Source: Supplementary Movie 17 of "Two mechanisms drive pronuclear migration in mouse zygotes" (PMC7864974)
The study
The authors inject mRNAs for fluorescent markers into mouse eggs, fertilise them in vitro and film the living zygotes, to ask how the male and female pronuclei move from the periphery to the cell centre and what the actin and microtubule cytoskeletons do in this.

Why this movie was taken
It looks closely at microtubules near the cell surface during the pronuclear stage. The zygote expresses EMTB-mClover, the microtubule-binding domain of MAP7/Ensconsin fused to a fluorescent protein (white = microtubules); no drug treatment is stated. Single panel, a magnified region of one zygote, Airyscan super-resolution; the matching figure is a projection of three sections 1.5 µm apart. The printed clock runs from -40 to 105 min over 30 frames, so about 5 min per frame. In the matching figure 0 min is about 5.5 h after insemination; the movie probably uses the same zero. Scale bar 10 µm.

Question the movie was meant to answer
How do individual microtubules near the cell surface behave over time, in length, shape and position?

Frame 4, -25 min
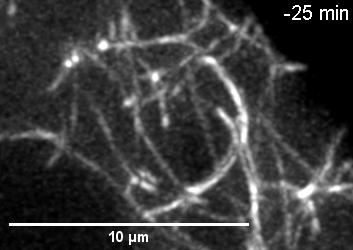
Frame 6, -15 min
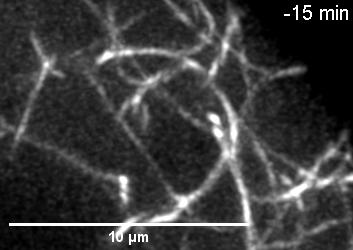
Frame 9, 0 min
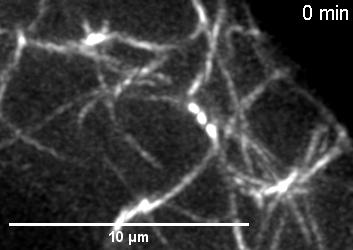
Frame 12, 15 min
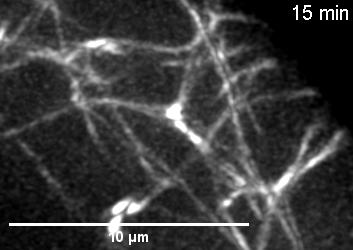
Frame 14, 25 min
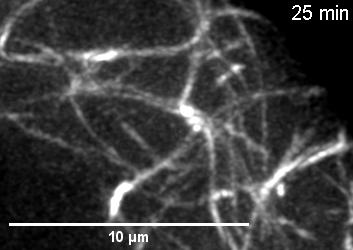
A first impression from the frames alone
The peripheral network creeps inward as one sheet, and the 'lost' node may survive as the bundle's moving inner tip. Seen: the node's position runs without a jump into the inner end of the later subcortical bundle. By eye it moves about 5 µm away from the surface side between -25 and 95 min. The junction, the arched bundle's lower end and a third bright bundle segment shift roughly 3-4 µm in broadly the same direction over most of this time. The cell edge also recedes, but apparently by less. The notes treat these shifts event by event and read the node as dissolving into a bundle. Inference: a slow shared creep of a few hundredths of a µm per minute would carry filaments from the cortex toward the interior, and could stretch out the node's cortical arm because its outer end stays at the surface. This matters for pronuclear centration, because bulk inward movement of the peripheral network could carry or pull on a pronucleus. Cell rotation or stage drift could produce much of the same motion.

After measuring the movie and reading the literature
One bundle sinks inward; no uniform sheet shown
In one fertilised mouse egg, much of the shared drift of microtubules near the surface is sideways sliding together with the surface, while one bundle that lengthens between the surface and its inner end sinks about 4 µm deeper, an event the authors already described in part.

The decisive test, registering the whole cell and asking what inward motion remains, cannot be run: the file shows one corner of one zygote, without the opposite cortex or z data.

The first reader saw a star-like node, a junction, an arched bundle and another bright segment move 3-5 µm the same way, and proposed a sheet creeping inward, with the node surviving as the tip of a later bundle. The shifts are real. But the bundle's outer end, taken as fixed, also moves 4.7 µm, mostly sideways along the surface, while remaining close to the edge. So much of the shared motion is surface and interior sliding together, as in a cell that drifts or turns. That cause is inferred.

It is not the whole story. The translation shared by six landmarks has an inward part about 0.7 µm/h faster than the edge recedes. Whether this is a sheet depends on the time window. In the first 55 min, three of five interior landmarks deepen, the junction is flat and the arch's lower end moves towards the surface. From 55 to 95 min all three trackable landmarks deepen, including, by about 1 µm/h, the cortical end itself, so edge-fit lag or a change of plane may contribute. A uniform sheet through the movie is therefore not supported; a weak, late or uneven flow remains possible.

The second half of the claim does better. The node's place runs continuously into the bundle's inner end, which goes from 2.3 to 6.3 µm deep at 1.9 µm/h while the bundle doubles in length. This is one bundle in one cell, and identity across 5-min gaps is an inference.

In other movies of the paper about five of nine nodes in untreated or control cells move inward: Movie 18 one of one, Movie 16 one of two, Movie 14 about three of four, Movie 19 none of two. None of two asters with dynein blocked and none of four with actin disrupted clearly does. Because the Movie 19 controls also failed, my tracking does not test actin. Whether the bundle here is pushed or pulled is untested.

The paper already shows the core. Figure 8g marks both ends of this bundle from 45 min as displacement away from the cortex, and the text says the inner end is pushed inwards; most asters are reported to move inward, dependent on dynein. Collective gel-like movement is known from frog egg extract. What is left is the bundle's earlier life as a node and a depth rate. I score it low.

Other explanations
A. One coherent inward-creeping sheet for the whole movie. For: same lab-frame direction; inward excess of 0.68-0.90 µm/h; 3/3 landmarks deepen late. Against: in 0-55 min the arch end moves towards the surface (-0.81±0.19), the junction is flat (0.06±0.27), and a uniform convergence term barely improves the fit. About 0.12. A weaker, uneven or late-only inward flow: about 0.2.
B. Rigid drift or in-plane rotation alone. For: explains much of the lab-frame motion. Against: it keeps depth constant, yet the node deepens 4 µm. About 0.05.
C. Out-of-plane roll or focus change in a thin projection. For: filaments enter and leave, the edge recedes, depth of the cortical end itself rises late. Against: the outer end stays at the edge and length grows smoothly. About 0.12; could explain part of the late shared deepening; needs z data.
D. Node dissolved and the later inner end is a different structure. For: star arms vanish around frames 14-20, 5-min gaps. Against: continuous position and bright segment, constant distance to the junction. About 0.15.
(C and D can coexist with the main account, so the numbers need not sum to one.)

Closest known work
Nearest, opened: PMC7864974 (source; figures and text passages). Same cell, bundle and direction, read as pushing. What is left as new: only that the inner end appears to be the former node, its depth rate (1.9 µm/h), and that surrounding landmarks share sideways motion but not a common depth rate.
Opened by keyword passages: PMC7759381: frog egg extract, microtubules, ER and F-actin co-move as a deformable gel; same idea as the "sheet", but outward aster movement, another system, several components measured.
Opened by keyword passages: PMC8713988: shape cycles of mouse zygotes in interphase; bears on slow edge movement, not on nodes.
Not opened, abstract only: PMC4725770, actin/myosin-based coarse centring of pronuclei in mouse zygotes; PMC3698173, cargo transport by dynein centring centrosomes.

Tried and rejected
My first statement that about 77% of the motion is drift was too strong: the common translation has an inward part in excess of the edge, so I narrowed it. Whole-field correlation: several steps hit the ±14 px search limit and the right-hand region is dominated by the cell edge, so only its jerkiness is used. Landmark step correlations ranged from -0.48 to 0.82, no clear answer. Simple-threshold edge replaced. Movie 18: circle fit unstable, so depth was taken from the local edge in the zoom panel, 10.1 to 13.1 µm in 33 min. Movie 16: second control aster lost by the tracker (23.1 to 23.6 µm with jumps); p150-CC1 outline has 12-15 edge points. Movie 19: my tracking did not separate groups; DMSO 17.7 to 18.1 and 25.0 to 23.7 µm, cytochalasin D 16.0 to 16.3, 16.6 to 16.0, 27.2 to 27.0, 20.3 to 19.2 µm, with bad circle fits in one cell. Movie 14 over 120 min: 21.9 to 18.0, 13.6 to 10.7, 14.0 to 9.7 and 27.0 to 26.4 µm from the centre; projected distances, and the tracker may have changed object.

